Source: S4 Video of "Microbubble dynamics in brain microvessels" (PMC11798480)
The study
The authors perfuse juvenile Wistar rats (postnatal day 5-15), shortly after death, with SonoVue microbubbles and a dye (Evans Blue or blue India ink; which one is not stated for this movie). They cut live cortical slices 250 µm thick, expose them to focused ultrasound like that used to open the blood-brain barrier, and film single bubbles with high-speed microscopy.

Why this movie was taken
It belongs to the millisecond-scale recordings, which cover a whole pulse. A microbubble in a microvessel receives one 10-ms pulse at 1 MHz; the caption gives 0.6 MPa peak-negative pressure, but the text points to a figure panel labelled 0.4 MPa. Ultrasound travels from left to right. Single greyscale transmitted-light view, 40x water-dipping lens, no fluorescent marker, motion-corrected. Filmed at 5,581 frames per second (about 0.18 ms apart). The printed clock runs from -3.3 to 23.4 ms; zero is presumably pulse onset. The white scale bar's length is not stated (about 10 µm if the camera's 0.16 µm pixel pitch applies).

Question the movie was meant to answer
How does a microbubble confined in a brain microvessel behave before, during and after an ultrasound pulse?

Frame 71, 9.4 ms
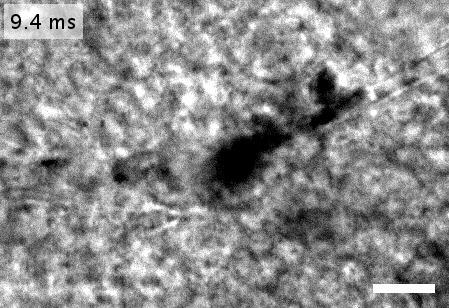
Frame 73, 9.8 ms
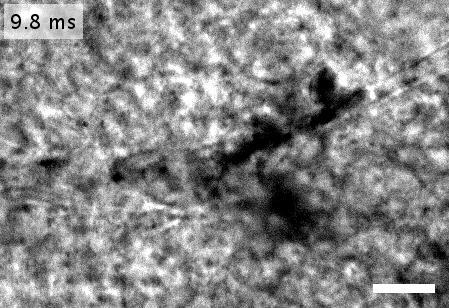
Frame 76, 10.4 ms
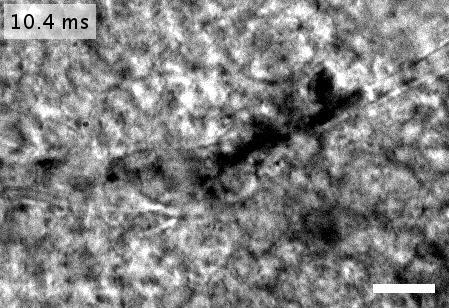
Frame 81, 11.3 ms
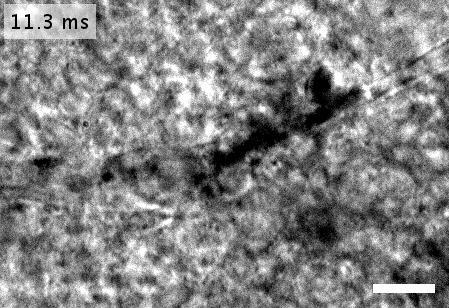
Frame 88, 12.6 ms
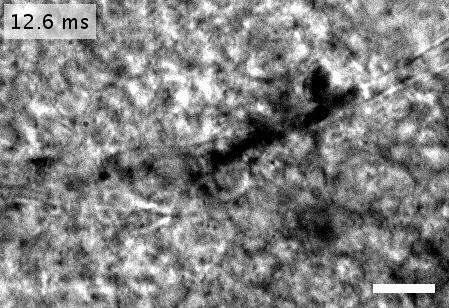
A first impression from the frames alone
New refractile specks mark a candidate exit site on the vessel wall. Seen: the gas enters the bend at 9.4 ms and a dark patch lies beyond the lower wall at 9.8 ms. By 10.4 ms a small cluster of bright and dark grains sits just outside the column, near the patch's thin trace. It persists to 23.3 ms and is not evident before the pulse or in the misplaced pre-pulse-like last frame. Known: driven microbubbles can cross or puncture small vessels. Inference: the grains could be gas fragments, shell lipid, extruded dye or torn wall at the crossing point, which would localise an otherwise unproven extravasation. They could also be tissue detail uncovered when the dye moved.

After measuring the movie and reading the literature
New speck appears beside a bubble's tissue path
In one recording, a tiny dark speck appeared and stayed just after an ultrasound-driven bubble swept past tissue beside a brain capillary, but it is one of many altered spots there and does not show where, or whether, the bubble broke through the vessel wall.

The first reader proposed that grains beside a brain capillary mark the hole through which an ultrasound-driven bubble left. That needs a wall label and a z-stack, which do not exist here, and the spatial test that could be run came out against it.

In this one event a new speck is real. After registration, a dark dot about 1 um wide is absent through frame 72, present from frame 74 (about 10.0 ms) and still there at 23.3 ms. The site changes by 69-82 grey levels, against at most 30 in undisturbed tissue. The dot moves with the tissue at 8 of 8 times checked, so it is not camera dust. But an adjoining bright grain is probably old: the brightest local speck before the pulse lay there, was pushed about 7 pixels, and a dimmer one is back within 2 pixels in frame 74.

The dot does not localise an exit. It lies 2.7 um from the top of the frame-73 shadow and by eye 4-5 um from the authors' track. It is one of 33 strongly altered spots early and 19 late; 7 and 4 of these lie nearer the trace. The rounded outline is altered just as densely, and 3 of 3 control areas show none.

What the dot is remains untested. I lean to rearranged tissue at the edge of the bubble's route (about 50%): 18 of 22 strongly changed spots also lack a clear pre-pulse counterpart. A gas, shell or dye remnant is nearly as likely (about 38%). In its favour, the dot has the highest early contrast of the 22, with a round dark core and bright rim. Its fading is no help: it plateaus and 9 of 22 spots fade similarly. My comparison with a known bubble failed.

None of 4 other movies repeats it clearly. S6 has an exit, but beads lay there beforehand and one control area is as altered as the path; S7 is too coarse; S5, without an exit, has 4 altered spots beside its bubble.

The source's Fig 3 plots this bubble crossing the outline under a title of motion within the vessel, and marks no grains. Fig 4 shows other fields. Extravascular remnants and discrete exit sites are already described, in other tissues and mostly at higher pressure, in or via PMC10945333. A pre-existing blurred patch on the route even leaves open an out-of-focus branch instead of a wall crossing. What is new is one unidentified speck.

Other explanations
(1) Gas, shell or dye-particle remnant left near the route: about 38%. For: abrupt onset within about 0.2-0.4 ms of passage, compact dark core with bright rim, highest early contrast. Against: no bright core seen, and it plateaus rather than vanishing in 13 ms. Its early fading (tau 2.0 +/- 0.3 ms) is not specific: 9 of 22 changed spots fade to 0.8 or less of their early contrast. The optical comparison with a known bubble failed because my automatic centre missed the S6 bubble's core, and the dot is near the resolution limit, so gas is neither shown nor excluded.
(2) Torn wall or exit hole at the grains: about 5%. Off the trace and track; no wall label.
(3) Tissue simply uncovered by displaced dye: about 4%. The site was clear tissue before the pulse.
(4) Drift, dust or whole-field focus change: about 3%. Registered controls, median correlation 0.98 and motion with tissue speak against it.
Separate and unsettled: wall crossing or a dye-filled branch out of focus. A blurred dark patch lay on the route before the pulse; its old area cleared (66 to 117) while the area at lower right darkened (89 to 53).

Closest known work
Nearest opened: PMC10945333 (passages). Chorioallantoic membrane in vivo, 1-3 MPa: red cells leave at the same discrete place where a bubble extravasated. It also cites rat mesentery work (4-7 MPa) in which bubbles crossing walls left post-insonation remnants in extravascular space; that cited paper was not found or opened. Same: a lasting mark after a bubble's passage. Differs: tissue, pressure, and no micron speck next to a brain capillary.
Source PMC11798480 (opened): extravasation, fragmentation and lasting vessel change; does not mention the speck.
PMC7605868 (passages): bubbles reversibly deform gel and cites tunnels in agarose and fibrin; no specks.
Left as new: one unidentified persistent speck, in one event, beside the plotted route.

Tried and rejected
Rejected: camera dust; residual drift; splice, other than frame 148; whole-field focus change; dye stain at the grains. Dropped as evidence: the dot's fading as a sign of dissolving gas (9 of 22 spots fade, and it plateaus); S6 as a repeat; ring-and-core comparison with the S6 bubble (centre misplaced). An earlier control region gave extremes as large as the site because it included vessel edges; it was replaced by tissue-only areas. The correlation map detects known changes in S5, S6 and S8.

